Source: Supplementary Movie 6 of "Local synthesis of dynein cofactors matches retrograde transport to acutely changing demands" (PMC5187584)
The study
The authors grow embryonic rat dorsal root ganglion (DRG) neurons in microfluidic chambers that separate distal axons from cell bodies, change nerve growth factor (NGF) on the axons only, and test whether proteins made within axons matter for cargo transport.

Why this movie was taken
It is one condition in a set comparing NGF levels and knockdowns. Axons were kept in 5 ng/ml NGF for 24 h and transfected, in the axonal compartment only, with siRNA against Pafah1b1, the mRNA for the dynein regulator Lis1. They were then switched to NGF-free medium with LysoTracker Green for 15 min before filming. LysoTracker labels acidic vesicles, in axons mainly late endosomes and autophagosomes. Single panel of an axon field, live widefield imaging; the dark blue to green to white colours appear to be an intensity scale for one channel (not stated). One image every 13 s for about 4 min, 19 frames. No scale bar or clock; the direction of the cell bodies is not marked.

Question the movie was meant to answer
How do the labelled vesicles behave in axons without NGF when Pafah1b1 mRNA is targeted locally, and do they move or stay in place?

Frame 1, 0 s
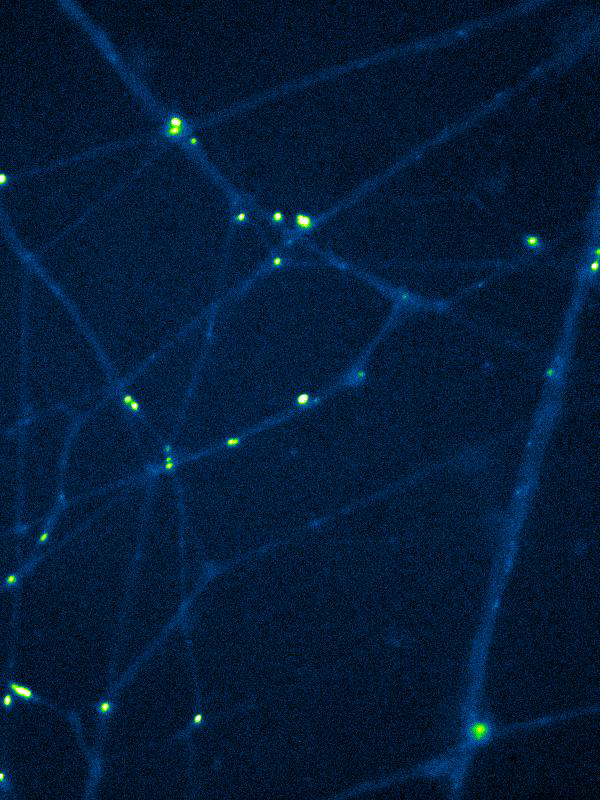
Embryonic sensory axons, cut off from their cell bodies by the chamber, rely on motors running along microtubules to exchange cargo with the soma. Axonal microtubules point their plus ends outward, so dynein carries late endosomes and autophagosomes home while kinesins drive outward travel. Lis1 helps dynein assemble with dynactin and start moving, especially under load. Axons can also translate some mRNAs locally, so siRNA confined to this compartment asks whether vesicles need Lis1 made on site once NGF is withdrawn. In other work, NGF loss leads, over hours, to a retrograde death signal and axon degeneration.

At this early stage the axons look intact: single fibres and a thick fascicle run continuously, without the widespread beading or fragmentation of degeneration. LysoTracker has collected in roughly two dozen bright, discrete organelles, so their proton pumps are keeping them acidic. They are spaced unevenly, some paired or clustered, several where axons cross or branch, and the long fascicle shows few along most of its length. Crossings might hinder transport, or overlapping axons may simply bring more vesicles together. One elongated signal could be a tubular organelle or several abutting vesicles. A single frame cannot show which are moving, and knockdown is not visible here.

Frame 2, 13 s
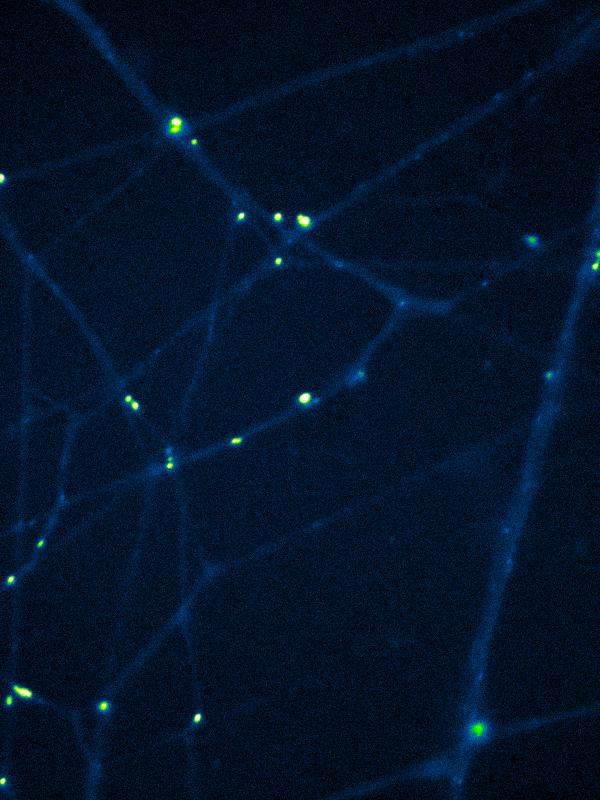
Nearly all the bright acidic organelles held their places for these 13 s, but two faint ones inside the thick fascicle may have been carried in opposite directions. Weak puncta midway along the fascicle vanished from their sites, and similar ones appeared about six of their own widths nearer the brighter fascicle vesicle and about ten widths the other way. Opposite shifts in one bundle would need motors, not stretching, though one interval leaves their identity unproven. In other neurons, dynein-driven late endosomes often move at around 1 µm/s during a run, which would take them many times their own diameter in this time.

The bright cargo did nothing of the kind. The paired vesicles below one crossing kept their spacing, and the groups at the upper junctions barely shifted. One small vesicle on a thin lower-left branch slipped about its own length along the fibre, which could be a brief motor-driven step, diffusion or flexing of the axon. The vesicle on the side branch near the fascicle dimmed sharply without travelling; the whole field dimmed too, so focus is a likely contributor, though loss of acidity cannot be excluded. A stall of bright cargo fits too little Lis1 to start dynein, but one interval cannot separate that from an ordinary pause or tethering.

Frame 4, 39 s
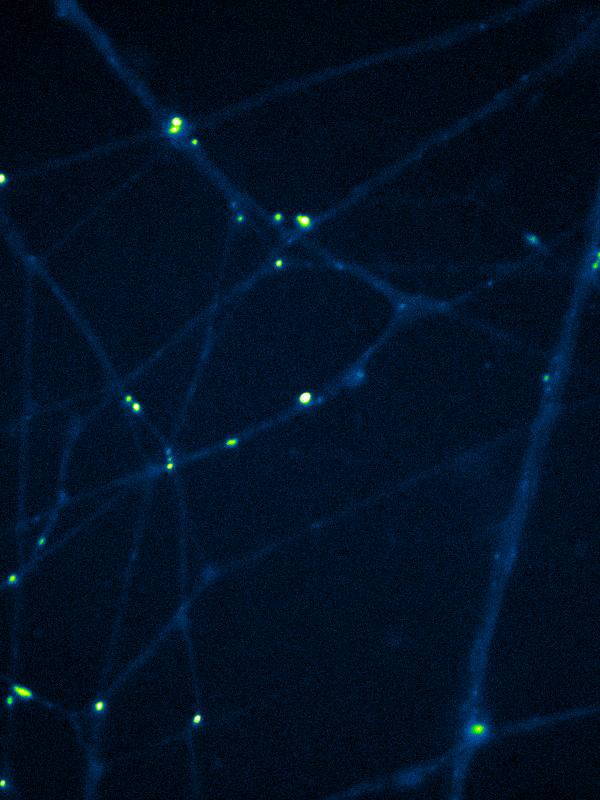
Two faint acidic organelles in the thick fascicle kept travelling in opposite directions, so motor transport is not abolished, while the bright ones only rock in place. One moved on toward the brighter fascicle vesicle in both intervals and by 39 s lay just below it. The other ran some six widths the other way by 26 s, then paused. A faint punctum on the uppermost right-hand axon also jumped about seven of its widths away from the upper-left cluster between 26 and 39 s. Opposed movement in one bundle points to both dynein and kinesin working, or to axons of opposite orientation, and excludes simple stretching.

Among the bright vesicles, the lower member of the pair below the left crossing stepped about its own diameter away from its neighbour by 26 s, then came much of the way back by 39 s, while the upper one held still. The vesicle on the thin lower-left branch likewise slipped and partly returned. The elongated organelle on the middle axon crept about a third of its length toward the nearby junction, mostly undoing an opposite slip in the first interval, while the large vesicle behind it stayed put. Such reversals could come from opposing motors or Brownian motion on a loose tether. Scarce Lis1 would fit them, and the axons remain continuous, so breakage is not the cause.

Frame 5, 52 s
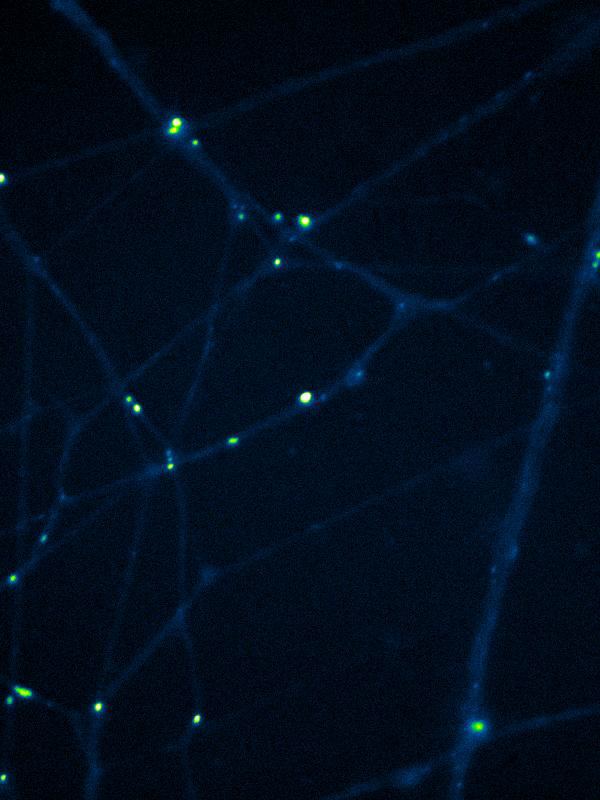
The bright acidic organelles remain parked, and nearly a minute in none has made a sustained run, whereas faint cargo starts and stops. In the thick fascicle, the punctum that had paused set off again in its original direction and covered three to four of its widths, while the one that had travelled the opposite way stayed parked below the brighter vesicle. Runs broken by pauses are typical of motor cargo. The faint vesicle on the thin branch leading toward the thick fascicle also moved about two of its widths farther from the junction, continuing a slow advance that began at 0 s; flexing of the fibre would not be expected to add up in one direction like this.

The elongated organelle on the middle axon has stopped creeping toward its junction, so its earlier advance looks like a brief nudge. The lower vesicle of the pair below the left crossing edged slightly away from its partner again, still within its earlier range, as expected of cargo on a loose tether or pulled by weak, opposing motors. Bright cargo that seldom leaves its site is compatible with poor dynein initiation when Lis1 is scarce, although this movie alone cannot assign the cause.

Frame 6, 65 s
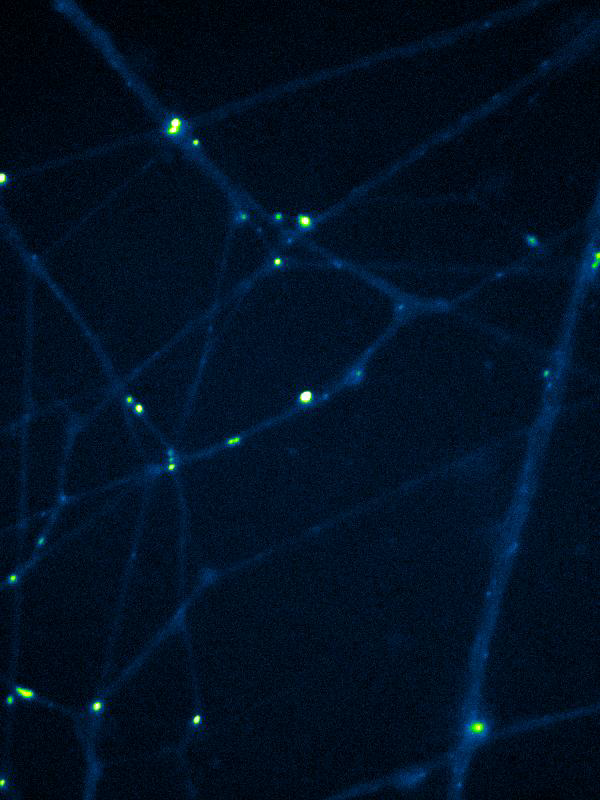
The brightest acidic organelles are still held at their sites, but faint ones are travelling, so the stall is clearest for strongly labelled cargo. The punctum moving down the thick fascicle, away from the brighter fascicle vesicle, covered about six more of its widths, and a second faint one lower in the same bundle appears to have moved some eight widths the opposite way. A faint punctum on the upper-right axon also shifted about five widths away from the bright junction. The first has kept one direction for several frames and can be followed with fair confidence; the others rest on single steps. Such runs mean that some transport persists, perhaps driven by kinesin or by remaining dynein and Lis1.

The small vesicle on the thin lower-left branch slipped again along its fibre, and the lower member of the pair below the left crossing edged a little farther from its partner, without a run. The bright vesicle at the lower-left branch point has shifted sideways with its own axon as the two fibres below it drew together, so it is being carried, not transported. The vesicle on the side branch near the fascicle brightened slightly in place along with the axons, so focus or illumination explains that change; it does not explain why most of its initial drop remains.

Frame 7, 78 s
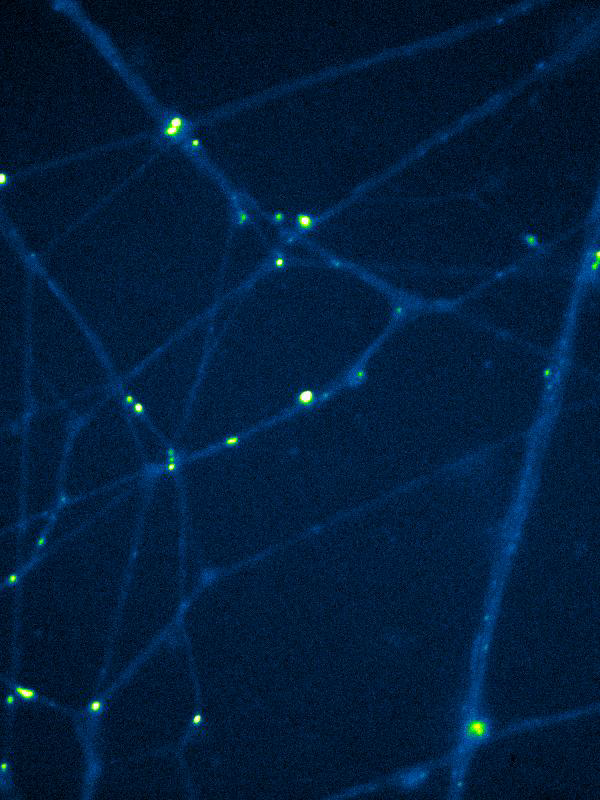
Faint cargo keeps running while bright cargo stays put. The punctum travelling down the thick fascicle covered about six more of its widths in the same direction, and the one on the uppermost right-hand axon moved three to four widths farther from the upper-left cluster. The slow vesicle on the thin branch toward the fascicle paused. Repeated steps along one line, with pauses, are what motor-driven cargo would show, but without the soma's direction they cannot be assigned to dynein or kinesin.

One strongly labelled organelle in the lower-left corner may also have broken from the stall: its spot now lies about two of its own diameters farther along the axon, toward the vesicle cluster above it. However, it sits at the edge of the field, where one vesicle could have left as another entered. The large vesicle on the middle axon, the pair below the left crossing and the upper-junction groups kept their places, and the elongated organelle barely shifted. Vesicles at the right-hand junction and beside the fascicle look brighter, but axons and empty background brightened too, so this does not show increased acidity. Lis1 knockdown has thus left some vesicles mobile, perhaps through residual Lis1 or kinesin.

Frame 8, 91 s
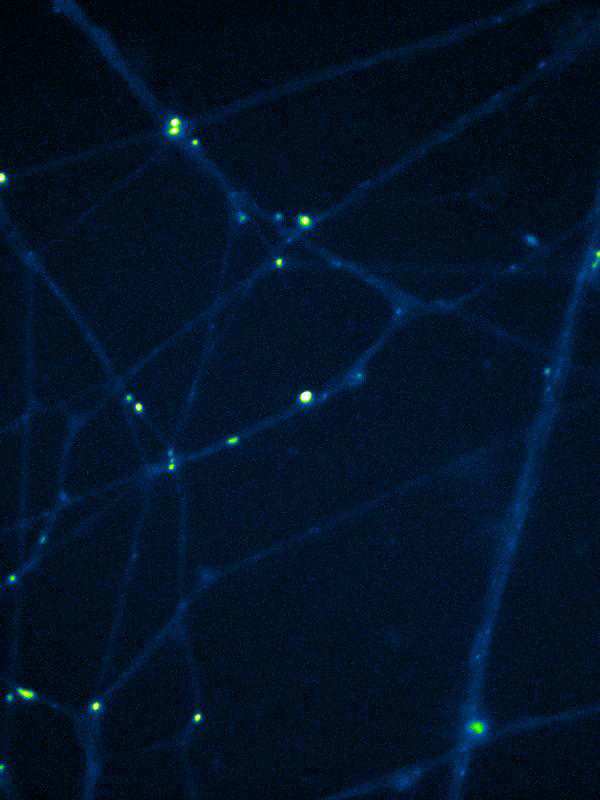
The faint vesicle on the thin branch leading toward the fascicle advanced again, by about four of its widths, so its slow travel away from the junction now spans a minute and a half in one direction. In the thick fascicle, the faint punctum that set off near the middle of the bundle moved a further three to four widths the same way, making some 35 of its widths since 0 s with one clear pause. These are the best evidence so far that motors still carry some cargo.

Almost all the strongly acidic organelles, by contrast, remain held in place, and none has made a sustained run. The large vesicle on the middle axon, the elongated one behind it and the pair below the left crossing barely moved. In the upper-left cluster, one of two touching vesicles pivoted slightly around its neighbour, suggesting local jostling in a shared confined space. The corner vesicle did not continue its earlier step and slipped slightly toward the edge, which weakens the case for a processive run. Many organelles dimmed, but axons and background dimmed with them, so the change in this interval is not evidence of lost acidity. Scarce Lis1 would fit this persistent stall of bright cargo, though the movie alone cannot establish that cause.

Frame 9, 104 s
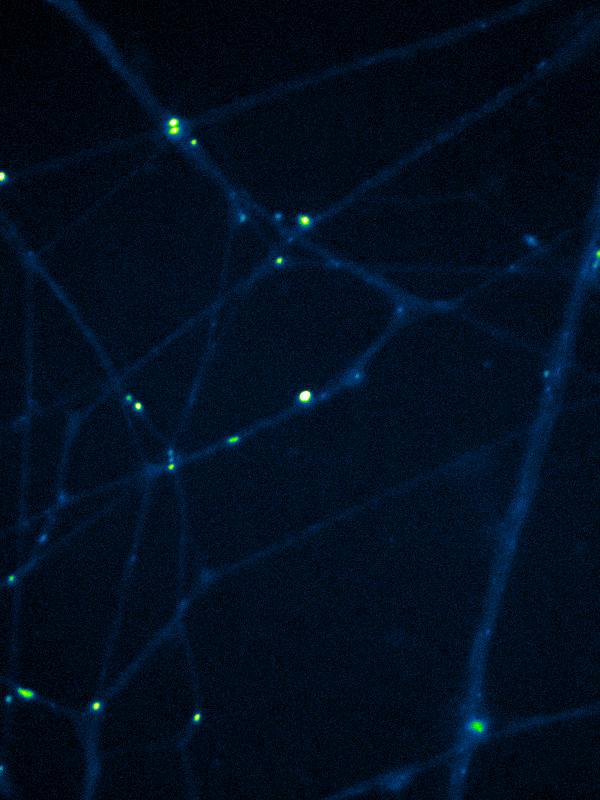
The strongly acidic organelles are still parked, and a further 13 s without a run makes a brief pause between motor runs a less likely explanation for so many of them. The large vesicle on the middle axon, the elongated one behind it and the pair below the left crossing kept their places. The two touching vesicles in the upper-left cluster again shifted only slightly against each other without leaving, as expected of cargo loosely held or jostled in one small space.

Faint cargo mostly paused as well. The vesicle on the thin branch toward the fascicle is dimmer but still at the site it reached at 91 s, so its step was real and it has halted there. The punctum that ran down the thick fascicle has also stopped. On the uppermost right-hand axon, the faint punctum went back about four of its widths toward the upper-left cluster, a reversal that fits opposing motors on one vesicle. A weak spot low in the fascicle may also have moved several widths, but its identity across the gap is uncertain. Residual transport is limited to weakly labelled cargo. The axons remain continuous, so this stall, compatible with scarce Lis1, precedes any visible degeneration.

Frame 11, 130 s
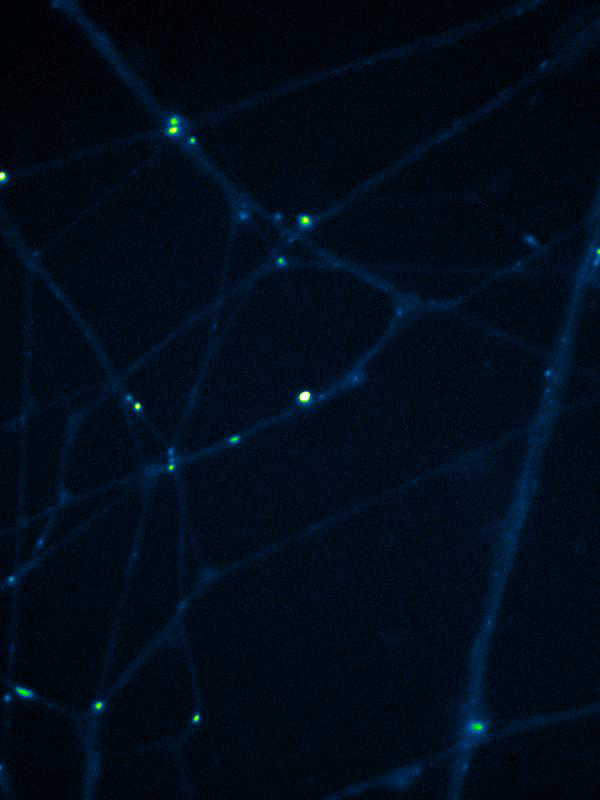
The bright acidic organelles stay stalled past two minutes, while faint cargo is moving again. The punctum on the uppermost right-hand axon appears progressively farther from the upper-left cluster in three successive frames, covering about ten of its widths. That is more persuasive than earlier single jumps, and since it had just backed up, one vesicle may be switching between opposing motors. The faint vesicle on the thin branch toward the fascicle also crept on by about two widths in its usual direction. Some motor transport therefore remains, although its direction relative to the soma is unknown.

The large vesicle on the middle axon, the elongated one behind it and the pair below the left crossing kept their places, while the touching pair in the upper-left cluster only shifted slightly. The small vesicle on the thin lower-left branch slipped about its own length along the fibre while its neighbours hardly moved, more of its back-and-forth. Several organelles dimmed along with the axons, so focus or bleaching is likelier than lost acidity. Local Lis1 shortage could leave such a mostly parked population, but this movie alone cannot show it.

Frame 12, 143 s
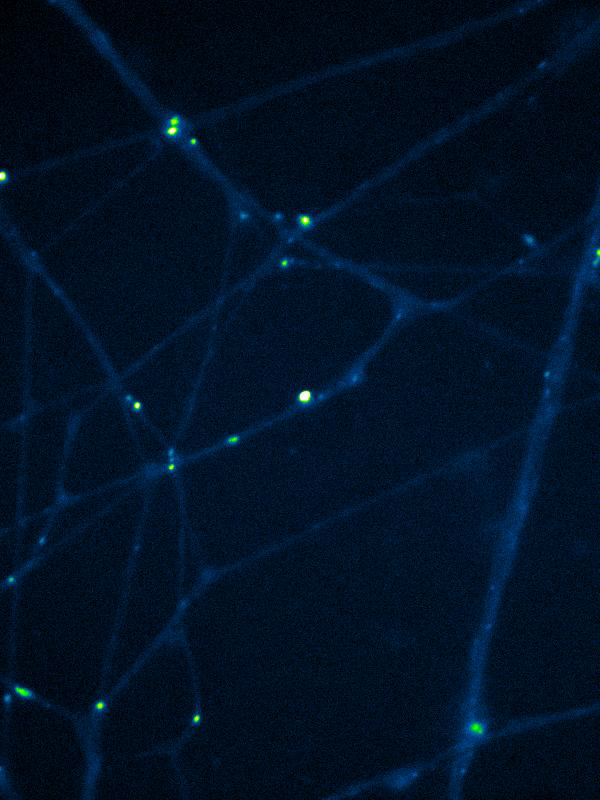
The strongly acidic organelles remain parked, and the axons that hold them are still continuous. The largest shift among those followed is in the vesicle just below the upper-right junction, which slid most of its own diameter along the thin axon leading right, while its brighter neighbour above stayed put. That difference argues against drift of the whole field, but the step is within the range of earlier rocking and could be a brief motor pull, loose tethering or flexing of that one fibre. The small punctum farther along toward the fascicle also edged by about its own width, again in the direction it has kept since the start.

In the thick fascicle, a faint vesicle below the brighter one became more distinct at the same site, probably through focus, since the axons sharpened too. The punctum on the uppermost right-hand axon, after its run to 130 s, is still visible close to where it ended, so it has parked and not vanished. Faint cargo thus moves in bouts separated by halts. The persistent stall of bright cargo still fits poor dynein initiation with scarce Lis1, without proving it.

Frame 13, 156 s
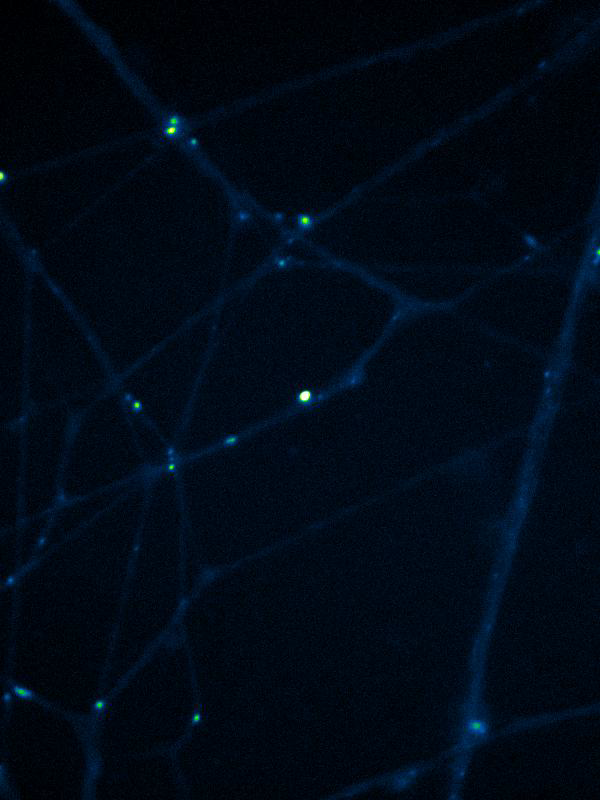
The strongly acidic organelles stay stalled, and the one that had just shifted has partly reversed. The vesicle just below the upper-right junction, which had slid along its thin axon by 143 s, has slipped more than half of the way back. That makes a sustained motor run less likely and fits loose tethering, opposing motor pulls or flexing of the fibre. The large vesicle on the middle axon, the touching pair in the upper-left cluster and the pair below the left crossing kept their places.

The small punctum on the thin axon near the fascicle moved again, by about two of its own widths toward the fascicle end, while the elongated signal beside it barely shifted. It has never clearly turned back since 0 s, so it is creeping in one direction, unlike the rocking bright cargo, under weak or intermittent motor force or carried by slow flow in the axon. Even so, such steps over 13 s are far slower than typical dynein runs. Many organelles dimmed together with the axons and background, so lost acidity need not be invoked for this change. Scarce Lis1 remains a plausible, unproven cause.

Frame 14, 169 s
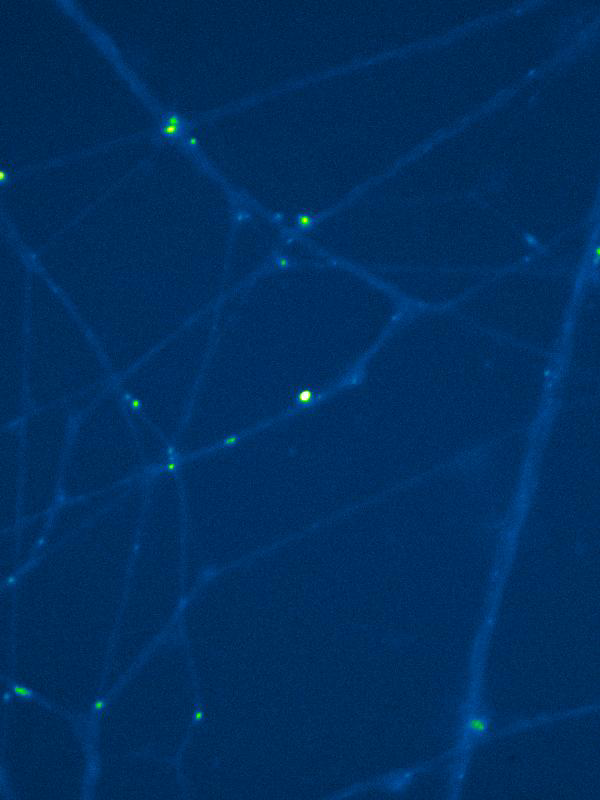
The strongly acidic organelles are still not being carried anywhere. The large vesicle on the middle axon, the elongated one behind it, the touching pair in the upper-left cluster and the bright vesicle at the upper-right junction all kept their sites. The punctum that had been creeping on the thin axon near the fascicle barely moved this time, so its advance is intermittent.

The best sign of transport is again a weakly labelled vesicle. A faint punctum on the upper-right axon, which had been parked, now lies three to four of its widths closer to the bright junction, while that axon kept its course, so flexing is a poor explanation. A brief motor pull is likely, but without the soma's direction it cannot be assigned to dynein or kinesin.

The whole field, empty background included, brightened together while the axons stood out no better, so nothing indicates increased acidity. Scarce Lis1 could leave cargo mostly parked with occasional short steps, though this remains unproven.

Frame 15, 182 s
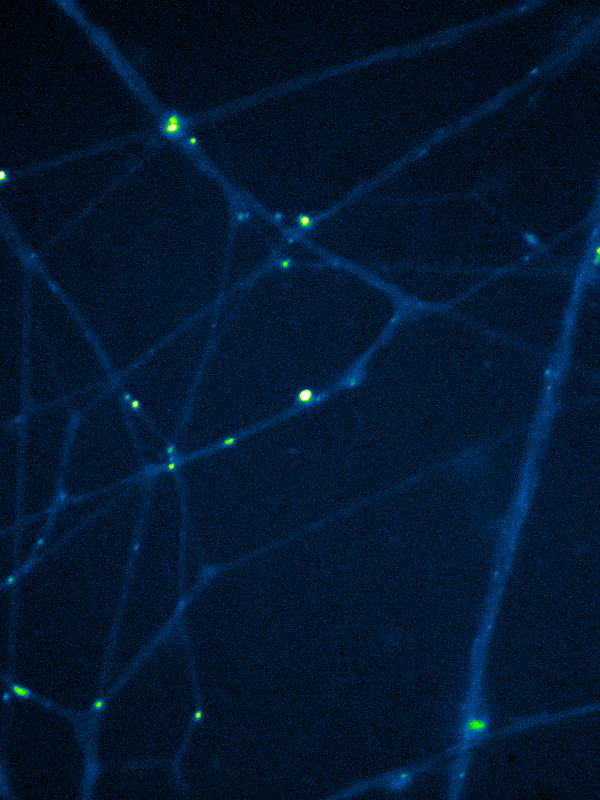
The strongly acidic organelles remain at their sites past three minutes, so the stall now spans most of the filming period. The large vesicle on the middle axon, the elongated one behind it and the pair below the left crossing barely moved. The two touching vesicles in the upper-left cluster drew closer and now overlap more, which fits continued jostling in a shared space. Fusion cannot be inferred, since two bright centres are still visible.

The faint punctum on the upper-right axon did not continue toward the bright junction and slipped slightly back, weakening the case that its 169 s shift began a motor-driven run. The vesicle just below that junction also slid only a fraction of its diameter along its thin axon.

Weak puncta in the thick fascicle and the middle-axon swelling became clearer in place as the whole image sharpened, so focus is likelier than arrival or acidification. The cargo still behaves as if tethered or poorly engaged by motors, as scarce Lis1 might cause.

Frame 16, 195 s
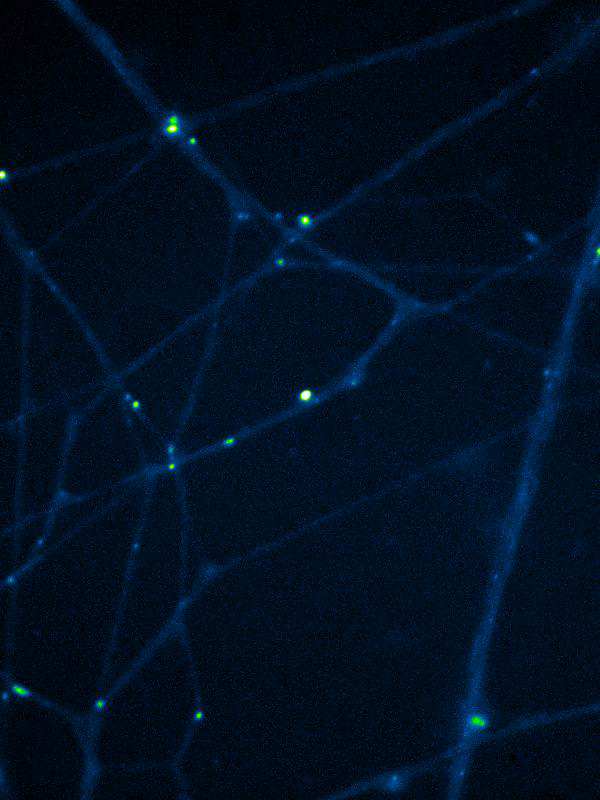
The strongly acidic organelles are still confined to their sites, and this interval adds more back-and-forth motion than net transport. The touching pair in the upper-left cluster separated into two clearer centres again, so their overlap at 182 s was not fusion. The vesicle just below the upper-right junction slid about its own diameter back toward the crossing, still without a run. The large organelle low in the thick fascicle shifted slightly along it and changed outline; it may have turned, or it may be several vesicles rearranging.

Weakly labelled cargo again gives the only hints of transport. The small punctum near the fascicle edged about its own width closer to it, in the direction it has kept throughout. On the uppermost right-hand axon, the faint punctum parked since its run to 130 s lies one to two diameters nearer the upper-left cluster, a small backward step that could come from bidirectional motor pulling or from rocking at its halt. Axons and background dimmed together, so lost acidity need not explain fainter vesicles. Scarce Lis1 remains compatible with the stall, but unproven.

